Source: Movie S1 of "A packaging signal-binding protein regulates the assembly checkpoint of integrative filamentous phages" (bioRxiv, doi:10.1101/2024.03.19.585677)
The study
The authors work with the filamentous phage ϕLf-UK and its plant-pathogenic host bacterium Xanthomonas campestris pv. campestris (strain Xcc-TcR). They study PSB15, a 15 kDa phage-encoded protein of previously unknown function, and ask what it does during phage production.

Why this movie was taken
It appears to be the wild-type reference for a set of seven live-cell movies comparing phage and host variants (the supplied caption says only "Movies S1"). Living bacteria carrying the pGII helper plasmid were infected for 30 min, at a multiplicity of infection of 1, with phage whose PSB15 is fused to superfolder GFP, then mounted in agarose. Bright signal should be GFP-PSB15, seen by TIRF microscopy, which lights only about the first 100 nm above the coverslip. The inner membrane was also stained with FM4-64, but the frames look greyscale and it is unclear whether that stain is shown. Single panel, 70 by 70 pixels, 30 frames at 1 frame per second; printed clock 00:01 to 00:30 (seconds). No scale bar is visible in the supplied frames.

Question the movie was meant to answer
Where does GFP-PSB15 signal appear in an infected cell, and how does it change over time?

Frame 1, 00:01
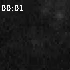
The system is a *Xanthomonas* cell infected by ϕLf-UK, a filamentous phage that can integrate its genome into the host chromosome. From work on related phages, the single-stranded circular genome is copied by rolling-circle replication, which pII initiates; the pGII plasmid presumably supplies that protein here. The new strands are coated by a phage DNA-binding protein and brought to an assembly complex in the inner membrane. There, coat proteins replace that covering as the virion is extruded, and the host stays alive. How a genome is selected and delivered to the membrane is less clear, and PSB15 could plausibly act at this step. Tagging PSB15 with superfolder GFP tests whether it gathers at particular envelope sites, and whether it stays there or leaves.

At the start, the cell shows no strong accumulation of GFP-PSB15 at the membrane facing the coverslip. Signal is close to background, with only a weak, diffuse patch toward one corner and a barely detectable one near the centre, and no cell outline can be traced. Because TIRF excites only a shallow layer, PSB15 may be scarce, spread thinly, or deeper in the cytoplasm; this frame cannot separate these possibilities, and it does not show whether assembly is under way.

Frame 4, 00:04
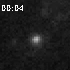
PSB15 becomes concentrated at one small site in the layer next to the coverslip, probably at the inner membrane. GFP-PSB15 is undetectable there at 00:02, forms a faint focus at 00:03 and is several times brighter at 00:04, while the weak patches elsewhere only flicker. This is too fast for new synthesis, since superfolder GFP needs minutes to fold and become fluorescent, so the cell must be relocating PSB15 it had already made.

The focus brightens almost in place, with no visible track leading to it. PSB15 molecules may be joining a fixed membrane site one after another, or a ready-made cluster, perhaps PSB15 bound to a phage genome, may be moving up from the cytoplasm into the TIRF layer. Two seconds of brightening cannot separate these. The compact spot, close to the size of optical blur, fits a local assembly site, but neither phage DNA nor the export machinery is labelled, so that link remains a guess.

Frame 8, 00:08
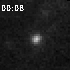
The cell now holds PSB15 at the site it formed seconds earlier. The GFP-PSB15 focus gains little brightness after 00:04, then stays about level through 00:08, with only frame-to-frame flicker and no clear displacement or spreading. The rapid loading phase is therefore essentially over. Free proteins, in the cytoplasm or the inner membrane, would typically disperse from a spot this small within about a second, so PSB15 is probably tethered to the membrane or part of a large, slow-moving complex.

The plateau suggests a limited load: one cluster may have arrived whole, or a fixed number of binding sites may have filled. Continued arrival balanced by departure would look the same, because total brightness does not reveal exchange. The steady signal also shows no net release of PSB15 yet, but whether a phage genome is waiting or being extruded here cannot be seen.

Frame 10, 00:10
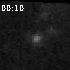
The membrane site is now losing PSB15 signal, so the plateau has ended. The GFP-PSB15 focus dims slightly by 00:09 and more sharply by 00:10, to roughly half its 00:08 brightness, without spreading or splitting. If PSB15 is being released, its molecules are probably leaving in portions and most are dispersing too quickly or deeply to follow. A faint second patch emerges beside the focus at 00:10, at a place that was close to background until 00:08. It holds far less signal than the focus has lost, so it could have received a small share of the released protein at most, and it may be unrelated.

Release could mean that PSB15 hands over its cargo, perhaps a phage genome, as assembly begins, but this is a guess. The whole cluster could instead be moving some tens of nanometres deeper, where TIRF excitation is weaker. Bleaching may contribute, though the preceding plateau argues against it as the sole cause. The growing blank edge suggests that the frames were realigned, so my earlier inference of a fixed, tethered site is less secure.

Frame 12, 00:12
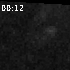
The membrane site has now lost nearly all its detectable PSB15, completing a visit of about eight seconds. The GFP-PSB15 focus falls from half its peak at 00:10 to a faint remnant at 00:11, and is close to background by 00:12. Gathering, holding and loss each occupy a distinct phase, as expected if PSB15 docks briefly and is then released, perhaps once a phage genome is handed to the assembly machinery; no cargo is visible to test this. A whole complex sinking out of the TIRF layer would look similar. If the focus held only a few GFPs, stepwise bleaching could also follow a plateau. However, a focus of similar displayed brightness in a companion movie stays lit for about 90 seconds, so bleaching is unlikely here if the illumination was comparable.

The weaker patch nearby gains signal from 00:10 to 00:12 while the first focus empties, and the 00:11 remnant lies slightly displaced toward it. The patch gains less than a fifth of what the focus has lost, and no bright spot crosses between them. It is therefore not the whole focus relocated, but it may be a second PSB15 pool that took up a small part of the leaving protein.

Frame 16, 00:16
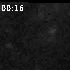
The cell brings PSB15 to the coverslip-facing layer again, but this visit is briefer and less anchored, and it ends back near the first site. The second pool stays in place through 00:16, though dimmer at the end. Between that pool and the vacated first site, diffuse GFP-PSB15 signal strengthens at 00:13 and tightens at 00:14 into a focus slightly brighter than the pool. By 00:15 the focus lies away from the pool and within half an optical blur width of where the first focus stood; by 00:16 it is gone. Because the pool barely moves, frame realignment alone cannot explain the shift. Either one complex is wandering along or just beneath the membrane, or separate clusters appear in turn; one frame per second cannot decide.

The return shows that fluorescent PSB15 can still reach the first site after its main load has gone. It may have stayed less than two seconds because that site no longer bound it, or because this was only a passing contact; both are guesses. The abrupt loss could be release, movement deeper or bleaching. A faint spot farther away was already hinted at by 00:14, so at 00:16 it is probably not the relocated focus.

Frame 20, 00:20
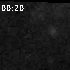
The cell makes no new strong PSB15 focus in this interval, but it keeps the second, weaker pool at the coverslip-facing layer. That GFP-PSB15 patch stays in place from 00:16 to 00:20 with only modest flicker, so its dimming at 00:16 was not the start of a loss. It has now lasted about ten seconds, longer than the brighter first focus, so PSB15 is probably held there by a slow-moving complex or replenished as molecules leave.

This survival under the same illumination weakens bleaching as the explanation for the first focus's disappearance, but does not exclude it: a pool slightly deeper in the TIRF layer would look dimmer and bleach more slowly.

Elsewhere PSB15 shows only weak, short-lived signal. The faint distant spot fades by 00:18, and a small spot that sharpens at 00:18 is diffuse again by 00:19, which could be brief membrane contacts or simply noise.

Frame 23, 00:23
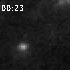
The cell brings a new PSB15 cluster to the coverslip-facing layer while the long-lived pool disappears. That pool holds through 00:21, fades at 00:22 and is almost gone by 00:23, ending a stay of about twelve seconds. Far from it, a faint GFP-PSB15 patch appears at 00:22, and by 00:23 a bright, compact focus, about five times stronger, stands slightly to one side of it, less than one optical blur width away. No signal crosses from the pool, so direct transfer is unsupported.

Most of the rise takes one second, which favours a preassembled cluster entering the layer and settling nearby, although fast binding at a membrane site remains possible. Such brightness late in the movie shows that the cell still holds unbleached PSB15, probably deeper inside.

Signal at the field's edge also brightens from 00:22. This zone was already in view, and much dimmer, in the first seconds, so realignment alone probably does not explain it; PSB15 may be gathering there too, perhaps in a neighbouring cell. Because one site fades as two others light up, the cell or cells could also have rocked against the coverslip.

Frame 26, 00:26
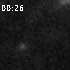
The cell is now losing PSB15 from its newest membrane-facing site, this time without the holding phase that the first focus showed. The GFP-PSB15 focus is brightest at 00:23 and dims almost evenly through 00:24 and 00:25, to about a third of that brightness at 00:26. It barely moves or spreads, so sideways wandering is unlikely. PSB15 is probably leaving piece by piece from a complex that stays put, or the complex is sinking out of the TIRF layer.

If loss marks cargo handover, the varying stay could reflect how soon an assembly site becomes ready, but this is a guess. The gradual fall also fits bleaching of several GFPs, although the earlier pool lasted far longer under the same illumination. Signal at the field's edge persists, arguing against a general loss of focus, and no strong pool returns elsewhere, which weakens my rocking-cell idea. A diffuse patch at 00:25 is gone by 00:26 and cannot be identified as released PSB15.

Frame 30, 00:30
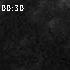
The cell brightens PSB15 again at its newest membrane-facing site, then loses it within two seconds. The GFP-PSB15 focus rebounds at 00:27 in almost the same place, to about four-fifths of its 00:23 brightness. At 00:28 it is a faint, broader patch, displaced back to where the cluster first showed at 00:22, and it is gone by 00:29. The rebound corrects my stepwise-loss reading: bleaching or one-way release cannot explain the whole sequence. A complex bobbing into and out of the TIRF layer, a second cluster reaching the same site, or GFP blinking could. The surrounding signal shows no matching shift at 00:28, so realignment probably does not explain the displacement. The complex may enter and leave the lit layer beside the place where it settles, perhaps coming loose as it moves away or deeper.

A weak patch elsewhere at 00:29–00:30 is too faint to call a new site, and the edge signal has also dimmed by the end. Across the movie, PSB15 gathers at a few sites for seconds at a time, compatible with transient docking before handing over a genome. Without labelled DNA or export machinery, that handover remains a guess.

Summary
In filamentous phages generally, new single-stranded genomes reach an inner-membrane complex that extrudes virions from the living host. This movie follows one component, PSB15, in the layer next to the coverslip. GFP-PSB15 is sparse at 00:01. It gathers into a compact focus at 00:03–00:04, stays about level through 00:08, and is nearly lost by 00:12. A dimmer pool lasts from about 00:10 to 00:22. A brief focus appears beside it at 00:14, lies almost back at the first site at 00:15 and is gone by 00:16. A second bright focus forms elsewhere at 00:22–00:23, falls to about a third by 00:26, rebounds at 00:27 and is gone by 00:29. Only faint signal remains at 00:30. The seconds-long timing points to relocation of existing PSB15, probably into slow complexes that dock and leave. Handover of a phage genome would fit, but neither DNA nor export machinery is labelled. The two bright foci and the pool lie almost on one straight line, within a very faint elongated haze that shows only when frames are averaged. This fits a single rod-shaped cell but does not prove it; a separate haze near the field's edge, which brightens from 00:22, may be a neighbour.

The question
The movie answers this partly. GFP-PSB15 appears as a few small foci in the coverslip-facing layer, which probably includes the inner membrane, and each focus is temporary. Absence at 00:01, the bright focus at 00:08, its loss by 00:16, a new focus at 00:23 and its loss by 00:30 show this clearly. Several sites strung along one line suggest that PSB15 is not confined to one pole, but without a cell outline this is only probable, and membrane attachment is not shown. Nor does the movie establish why signal disappears: release and movement deeper both remain possible. Bleaching is less likely. The last site rebounds at 00:27, and foci of similar displayed brightness in companion movies last far longer, about 90 seconds in Movie S2 and 20 or more in S4 and S5, although equal illumination is not stated. The supplied captions do not say which variant each companion shows, so these longer stays cannot yet be tied to a phage or host component. Most companion movies checked also begin within a few seconds of a focus forming, so the clips were probably cut around such events and cannot show how often they occur.

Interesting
1. PSB15 stays for different times: about eight seconds at the first focus, about twelve in the dimmer pool, and two or less at the brief focus. Waiting for a free assembly site could cause this. Confidence is low with so few events. Measure many dwell times at several laser powers, with export-protein mutants.

2. PSB15 seems to come back to places it has used. The last site regains most of its signal at 00:27 after dropping to about a third, and the brief focus is almost at the first site at 00:15. This could mean repeat docking at one site, a complex bobbing in depth, or, for the rebound, GFP blinking. I am fairly sure of the rebound, less sure of the return at 00:15, and not of either cause. Imaging TIRF and widefield together, with a fixed membrane marker, would separate movement in depth from recruitment, and fixed cells would show blinking.

3. The two bright foci rise within a second or two, as if PSB15 arrives preassembled, perhaps on a genome. Confidence is moderate for the speed, low for the cargo. Faster imaging with labelled phage DNA would test whether both arrive together and PSB15 leaves first.

